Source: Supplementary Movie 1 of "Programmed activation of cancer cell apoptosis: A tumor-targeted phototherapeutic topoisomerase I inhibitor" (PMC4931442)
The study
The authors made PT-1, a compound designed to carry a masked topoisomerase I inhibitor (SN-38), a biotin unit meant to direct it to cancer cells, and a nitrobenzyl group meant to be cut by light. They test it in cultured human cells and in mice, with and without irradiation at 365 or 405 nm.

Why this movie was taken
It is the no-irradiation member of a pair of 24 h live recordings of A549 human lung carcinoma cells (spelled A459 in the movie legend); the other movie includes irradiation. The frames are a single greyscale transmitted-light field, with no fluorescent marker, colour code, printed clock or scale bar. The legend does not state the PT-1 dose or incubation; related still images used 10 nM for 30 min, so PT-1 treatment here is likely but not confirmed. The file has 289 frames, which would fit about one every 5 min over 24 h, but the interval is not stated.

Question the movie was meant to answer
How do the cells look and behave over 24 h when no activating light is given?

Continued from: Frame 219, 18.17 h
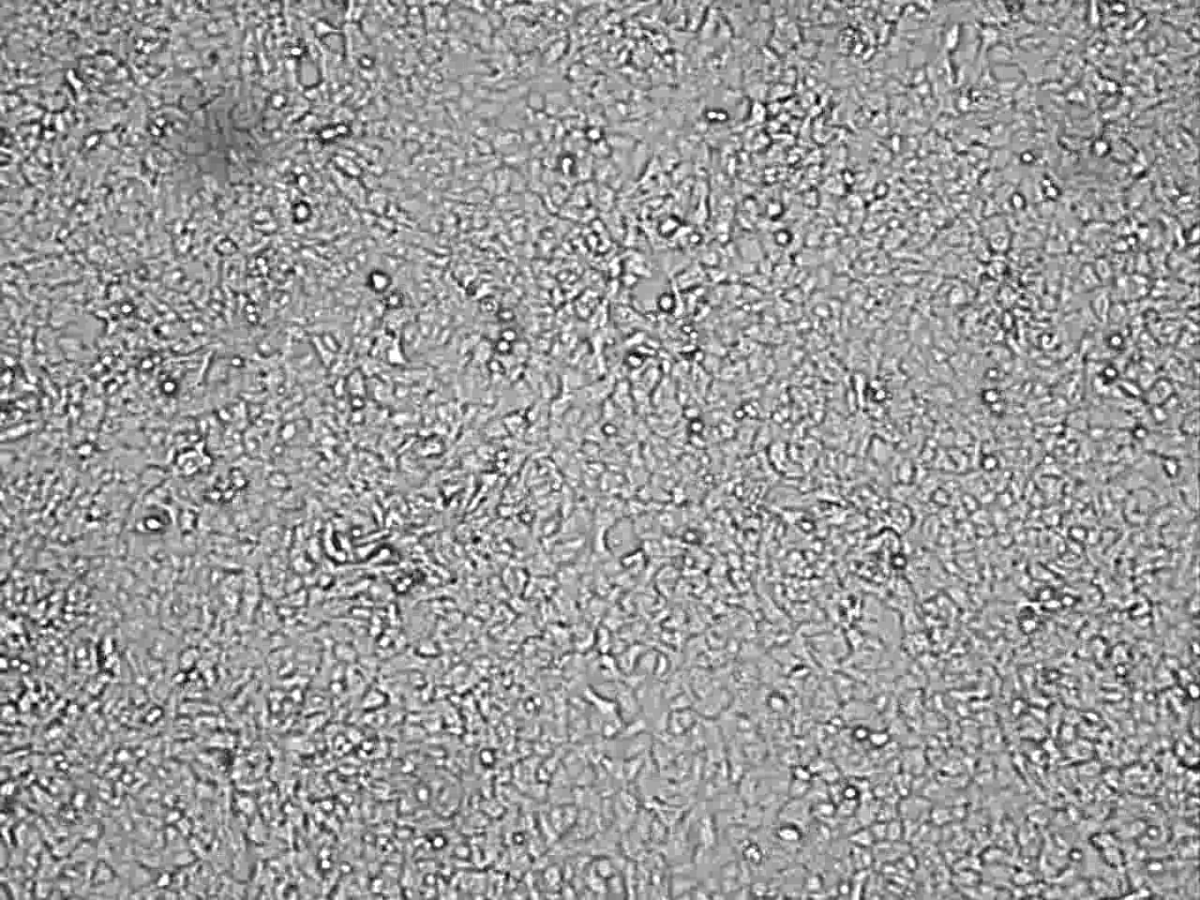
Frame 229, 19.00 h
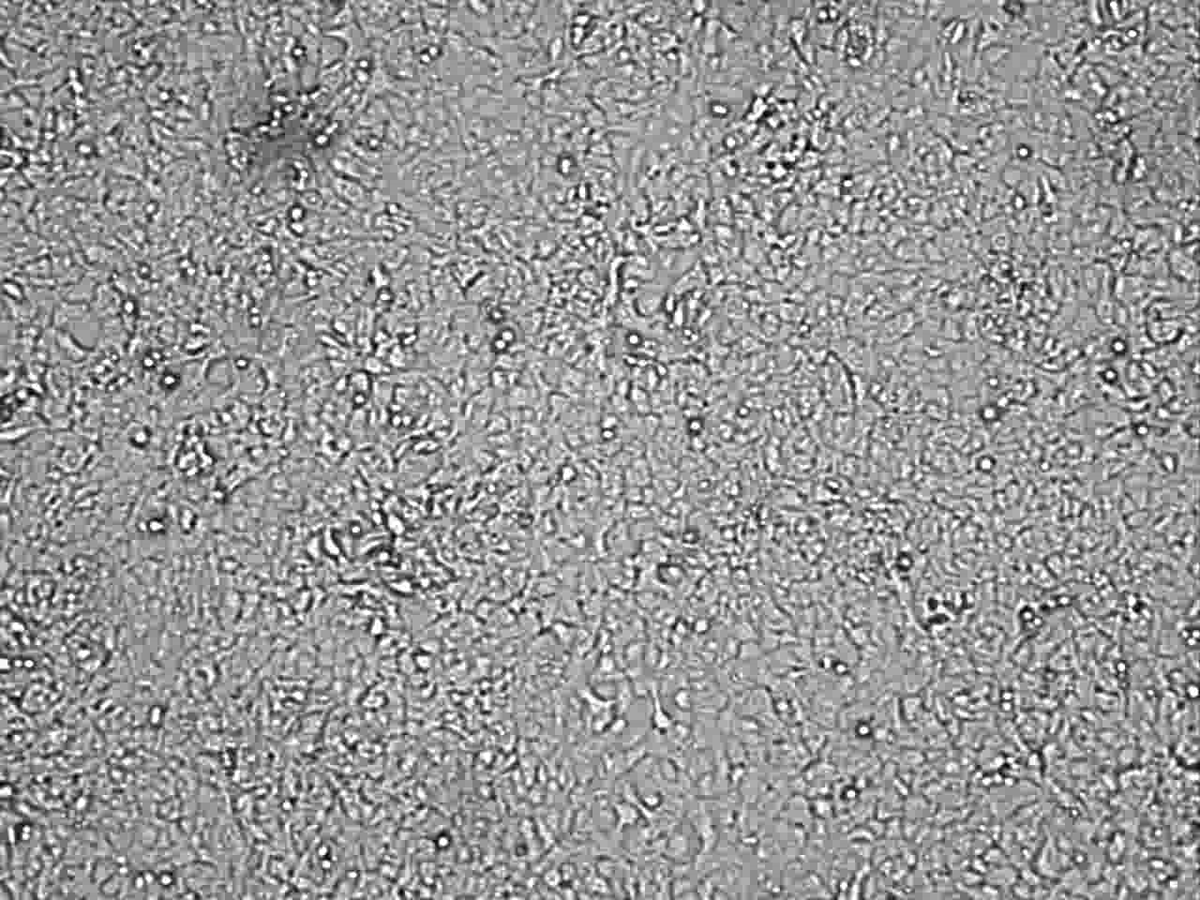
A549 cells are still leaving the rounded state at 19 h, though with less clear division outcomes than before. Left of centre, a large refractile cell becomes irregular by about 18.58 h and fades towards the sheet by 19.00 h, as expected when cortical tension drops and adhesions re-form. In the patch above centre, a sphere gives way to elongated bodies, probably respreading cells or daughters. The top-centre pair shrinks to one conspicuous body; one daughter may have flattened first.

Other cells become more contracted. Right of centre and low in the sheet, a bright cell present by 18.33 h rounds by 18.50 h and becomes two bodies by 18.67 h, probably a division; more bodies join them by 19.00 h, perhaps neighbours rounding, although blebbing is not excluded. Small refractile bodies also gather at the shadow from about 18.75 h; contracting cells or settling loose material would both fit.

Local retraction leaves tapered cells around the lower-centre patch. The surrounding sheet holds, so these few uncertain clusters do not amount to widespread leaked-drug toxicity.

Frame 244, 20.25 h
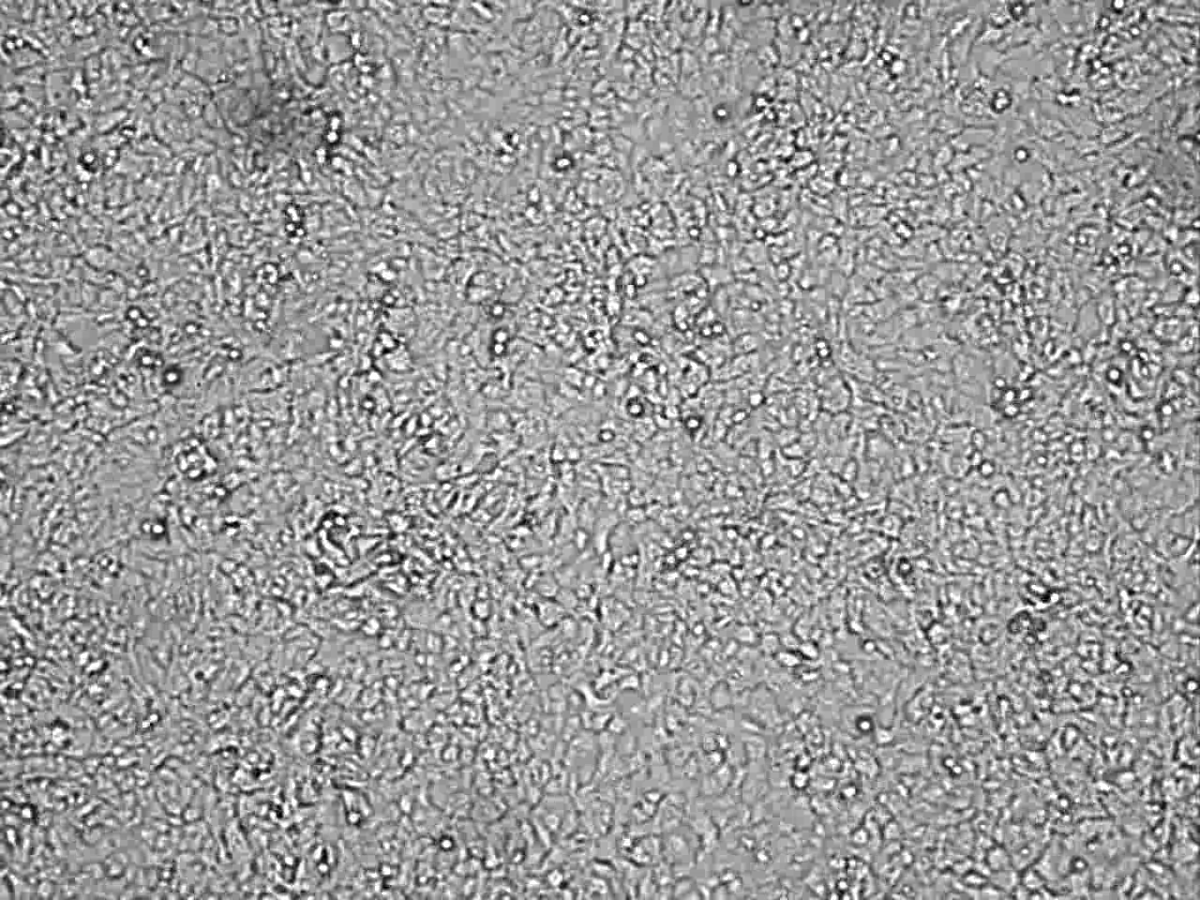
A549 cells are still completing division at 20 h, with outcomes clearer than in the last note. At the left, a sphere becomes two bodies by 19.50 h and respreads by about 20.0 h, a full exit from mitosis; nearby, another sphere that is single at 19.67 h gives way to two close bodies by 20.00 h, fitting cytokinesis. Just below the shadow, a rounded cell becomes two touching bodies by 19.67 h that turn smaller and darker by 20.25 h, so both division and blebbing remain possible. Right of centre, a sphere present since about 19.3 h stays single through 20.25 h, longer than the quick mitoses, so it may be delayed.

The lower-right cluster I left open is no longer distinct, which favours division and respreading over blebbing death, although I cannot follow each cell. Most of the small bodies at the shadow also fade, while spindle-shaped cells farther below contract and curve locally.

The rosette of rounded bodies at the left has broadened, through piling up, recruitment or division, while single spheres near it remain unchanged and may be dead or arrested. They are few, and the attached sheet shows no late wave of death of the kind substantial SN-38 leakage might eventually produce.

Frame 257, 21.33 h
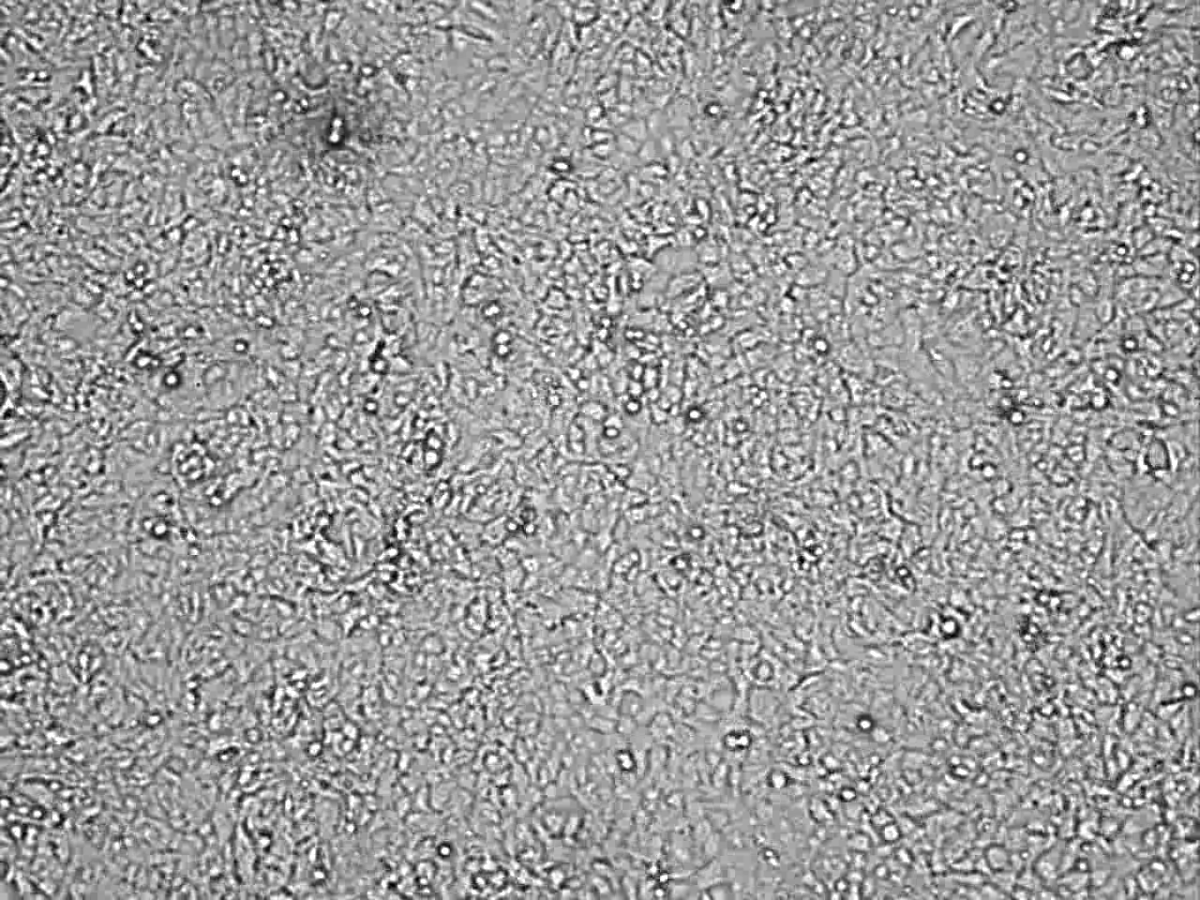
A549 cells are still entering mitosis at 21 h. In the lower centre, a new refractile sphere stands out by 20.75 h, stays single through 21.25 h and is two-lobed by 21.33 h, fitting a short metaphase followed by anaphase. A neighbour rounds by 21.17 h and is likewise two-bodied at 21.33 h, probably another division, while farther right a cell rounds from about 21.00 h with its outcome open.

The bodies below the shadow that I left open number three or more by about 20.6 h and are only dimming by 21.33 h, so respreading daughters and fragmentation both remain possible. The sphere right of centre is still single after two hours, consistent with a delayed mitosis or a dead cell.

The spindle-shaped group parts around a flatter area by 20.83 h and contracted cells gather along one edge, probably through local actomyosin pulling. The rosette at the left remains. The surrounding sheet is attached and some cells still divide, so the movie gives no sign of strong killing in the dark; the lower division frequency since about 12 h leaves slowed cycling open.

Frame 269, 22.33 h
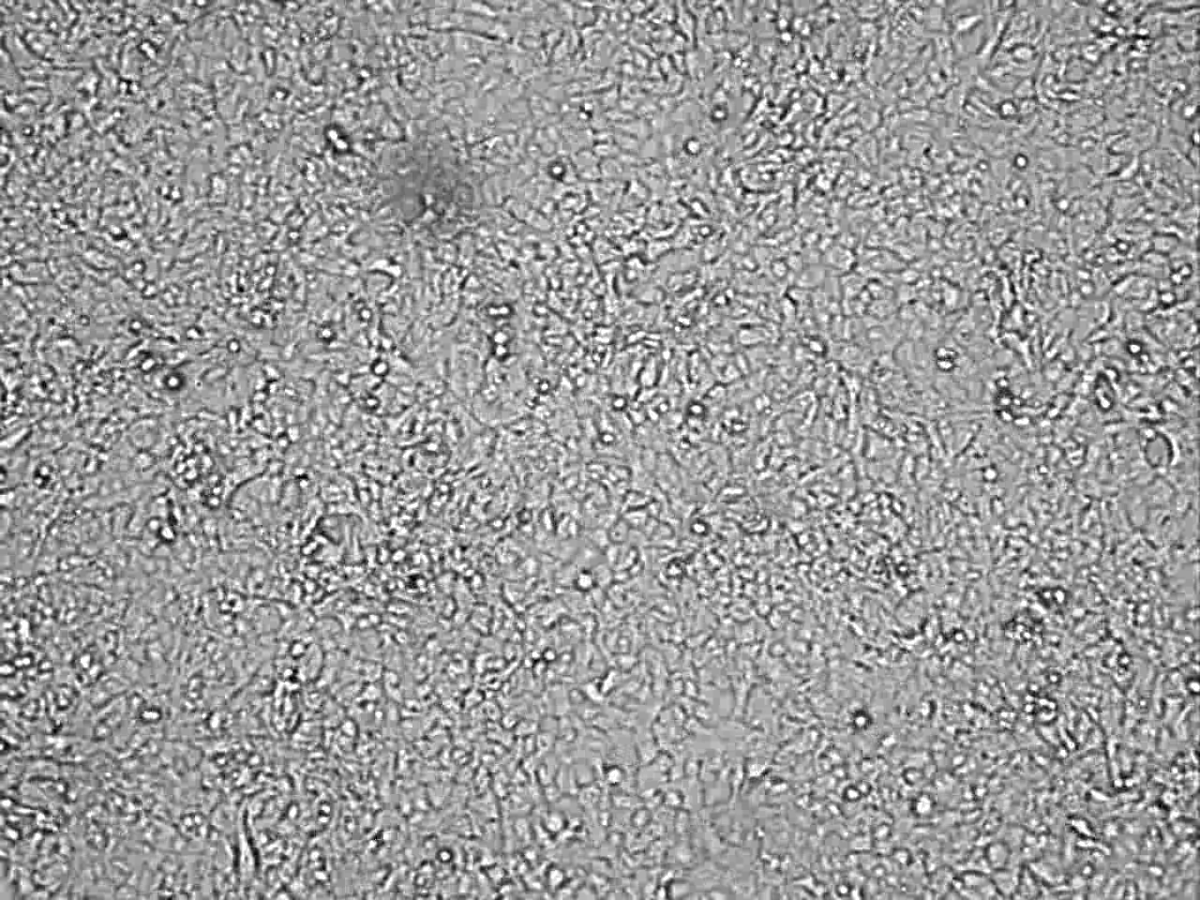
A549 cells are still entering, completing and leaving mitosis past 22 h. Below and to the right of the shadow, a cell that had been a small sphere for at least two hours is two-lobed by 21.50 h, separates further by 21.83 h and remains a touching pair at 22.33 h, fitting a late anaphase and cytokinesis before respreading. The rounded bodies just below it are the remains of the long-lived chain and do not divide. The two-lobed cells in the lower centre fade into the sheet by about 21.83 h, which supports the divisions I inferred there. Just above the centre of the sheet, an irregular cell becomes a compact sphere by 21.83 h, and right of centre another appears by 22.00 h; both are probably entering mitosis.

The cell farther right whose fate I left open looks briefly two-lobed, then single again, so it may still be arrested or only have touched a neighbour. Contracted cells beside the spindle-shaped group relax, probably as actomyosin tension falls.

The broad rosette at the left remains an exception in an attached sheet that still divides, with no late wave of death.

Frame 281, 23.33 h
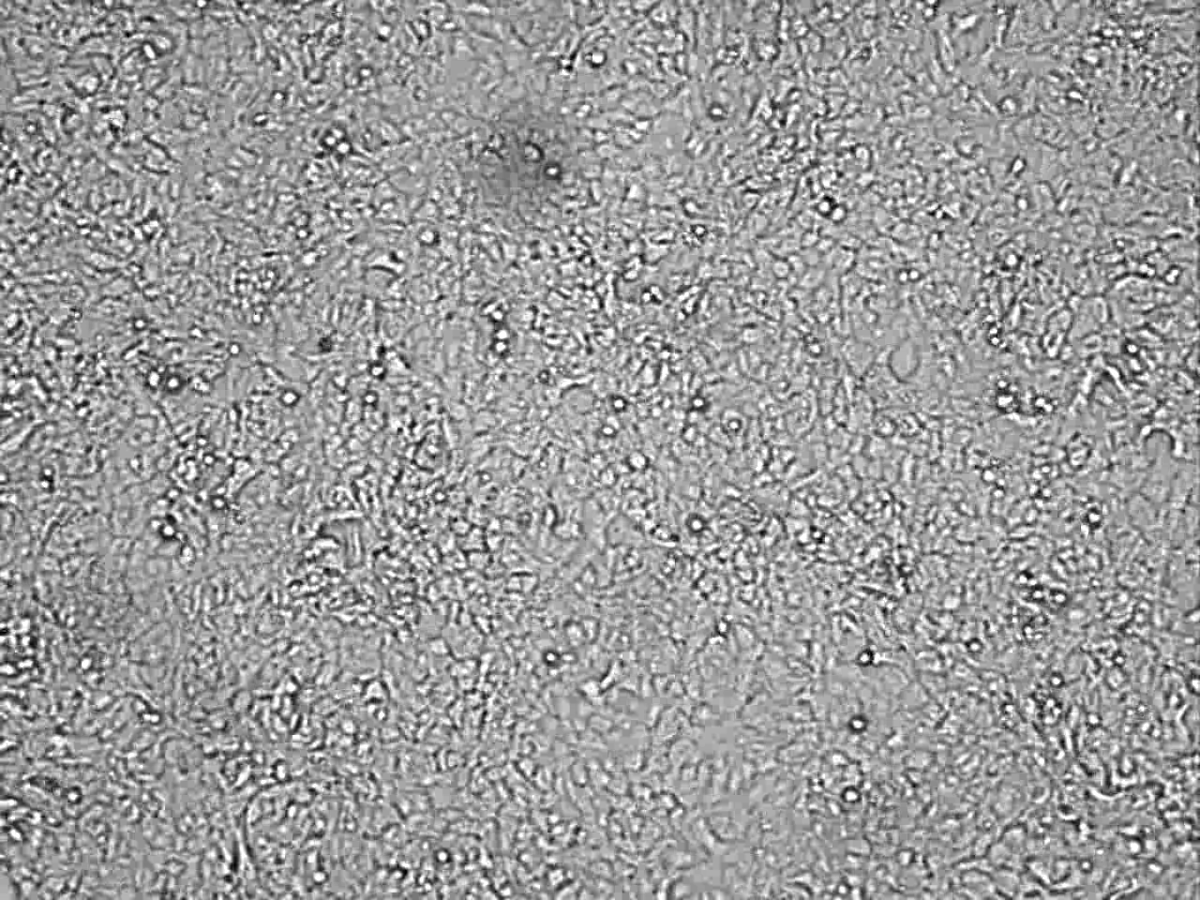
A549 cells are still leaving mitosis past 23 h, and one cell now looks more like a death than a division. Of the two stacked pairs below and to the right of the shadow, the upper turns irregular and loses refractility from about 22.83 h, consistent with daughters respreading. The lower pair stays bright and touching; it belongs to the refractile chain that has persisted there since the early hours, so dead, arrested or loosely attached cells are likelier than slow daughters. Farther right, near the top, a sphere becomes two-lobed by 22.67–22.83 h and is indistinct by 23.33 h, fitting another division.

Left of those pairs, a refractile sphere loses its bright centre and becomes a small, dark body by 23.00 h, still so at 23.33 h. This fits dying-cell condensation, although a focus shift could contribute. New spheres in the lower centre and upper right have open outcomes.

Such isolated loss occurs in untreated dense cultures too. The sheet remains attached, so there is still no population-wide killing in the dark, though arrest or sublethal damage could go unseen.

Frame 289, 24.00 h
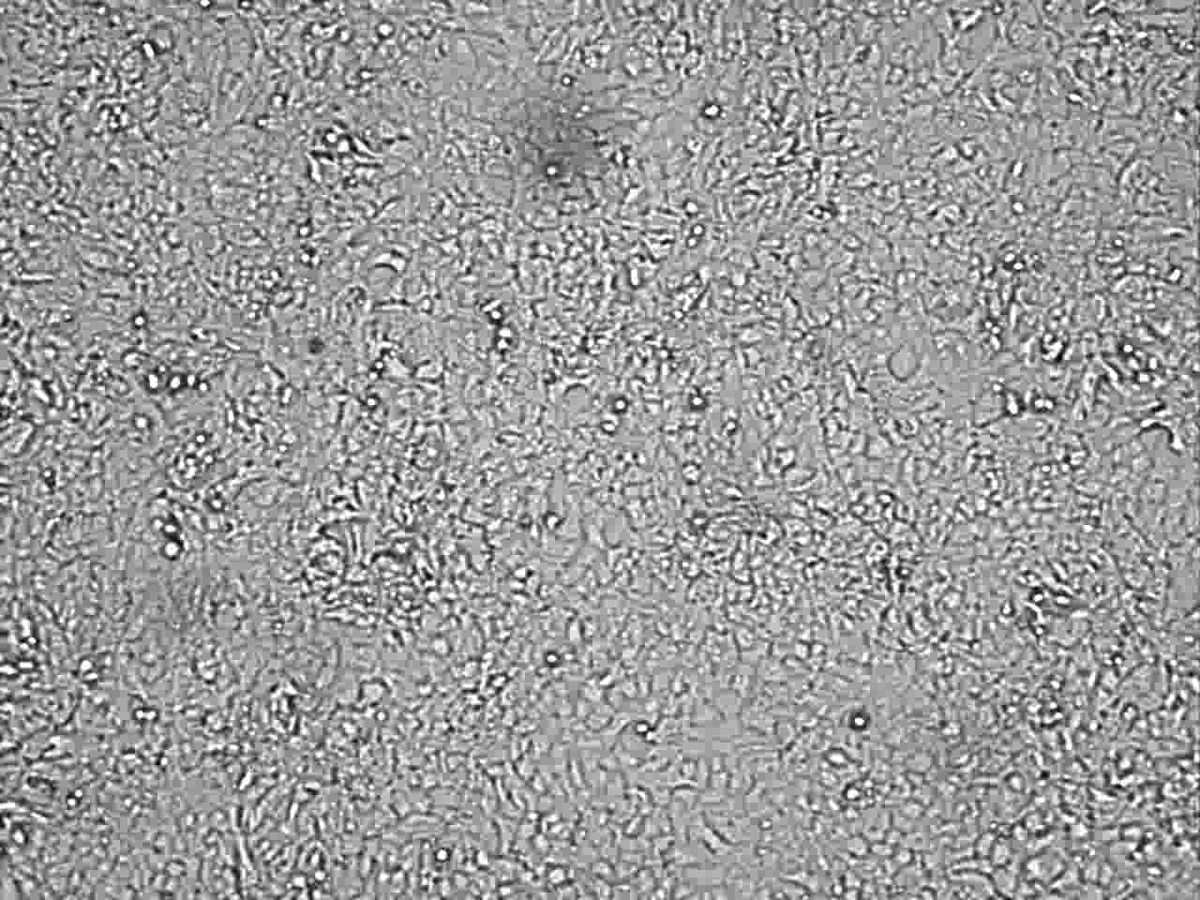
A549 cells are still leaving the rounded state as the recording ends. Right of centre, one refractile sphere loses its outline by about 23.67 h. Near the top right, another lengthens by 23.58 h and then fades, as expected when mitotic cells respread, though I cannot follow both daughters. Below and to the right of the shadow, a compact cell looks two-lobed at 24.00 h, perhaps a late cytokinesis. A new refractile body stands out in the lower centre from about 23.75 h.

The small, dark body at the left stays condensed, which strengthens the reading of isolated death. The bright lower pair still has not respread, and the rosette at the left also persists.

Over 24 h without activating light, the sheet stays attached and some cells divide almost to the end, but clear divisions have become less than half as frequent as in the first hours. If PT-1 is present, the cage probably keeps free SN-38 below a quickly lethal level; partial arrest from leakage cannot be told from crowding, since a day of low-dose camptothecin can arrest A549 cells with few deaths (PMC2841137). Only an irradiated comparison can show that light releases the drug, and later death would escape this view.

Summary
A549 cells form a nearly confluent sheet, held flat by integrin adhesions and cell contacts. To divide, a cell loosens its adhesions, raises cortical tension, rounds up, splits and respreads. Topoisomerase I relieves DNA twisting during S phase. Free SN-38 would trap it there, so leaked drug would probably act slowly: A549 cells given low-dose camptothecin for a day mostly arrest, with few dying (PMC2841137).

Rounded cells become touching pairs from 0.17 h and flatten by about 1.4 h, fitting ordinary mitosis. Similar sequences recur at 4.17, 8.67, 10.75, 14.50, 15.92, 19.50 and 21.33 h. They are not equally frequent: clear divisions run at roughly nine or ten an hour in the first four hours, then fall after about 12 h to two to four an hour. Spindle-shaped cells contract and respread locally around smooth patches. A minority stays rounded for hours, including a chain of refractile bodies present from about 2.5 h to the end, and one cell condenses into a small, dark body by 23.00 h, probably dying. No wave of detachment occurs, and the sheet is still attached at 24.00 h.

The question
Without activating light, A549 cells stay attached, keep near-confluent cover and move throughout the field for 24 h. They continue to round, divide and respread, but divide less often in the second half. The 0.00, 10.67, 19.00 and 24.00 h frames show the intact sheet; the 0.17–1.42, 9.58–10.67 and 20.75–21.83 h sequences show likely divisions.

The movie answers the descriptive question clearly: there is no widespread rounding, blebbing or loss. In the irradiated companion, by contrast, about half the field is nearly motionless from the first hours, while cells in the rest still move; but that field starts sparser, with gaps, so the two are not matched. Whether caged PT-1 is harmless in the dark is answered only partly, because treatment and dose are unconfirmed and no untreated control is shown. Survival for 24 h does not exclude leakage, since arrest can precede death, and the fall in division fits crowding, medium depletion, illumination stress or partial arrest equally well.

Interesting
1. Clear divisions fall by more than half after about 12 h, without a wave of death. Confidence is moderate to high for the fall, since crowding and image quality make late divisions harder to see, and low for its cause. Counting divisions with and without PT-1 at two cell densities, with EdU and phospho-histone H3, would separate crowding from S or G2 arrest.

2. One cell rounds at about 7.4 h, splits into two lobes only at 11.9 h, then draws back into one body that fades by 14.17 h; another compact body sits from about 0.5 h and splits at 5.00 h. This could be a spindle checkpoint delay from misaligned chromosomes or carried-over DNA damage, with failed cytokinesis in the first. Confidence is moderate for the delay and low for its cause. H2B-GFP imaging with and without PT-1, then γH2AX staining, would test it.

3. Spindle-shaped cells repeatedly curve around smooth patches, then pull in or part, as around 10.67, 12.92 and 20.83 h. Local actomyosin tension may open and close gaps, or thin cells may be spreading. Confidence is high for rearrangement, low for mechanism. Membrane and myosin reporters, traction force microscopy and blebbistatin could separate these.

4. At the left, a compact rounded body visible by about 4 h becomes a rosette of several bodies by 14–16 h and broadens by 19–22 h. Growth argues against inert debris alone: cells may pile up, divide without respreading or gather around dead ones. Confidence is high that it enlarges, low about viability. Annexin V, propidium iodide and phospho-histone H3 would help.

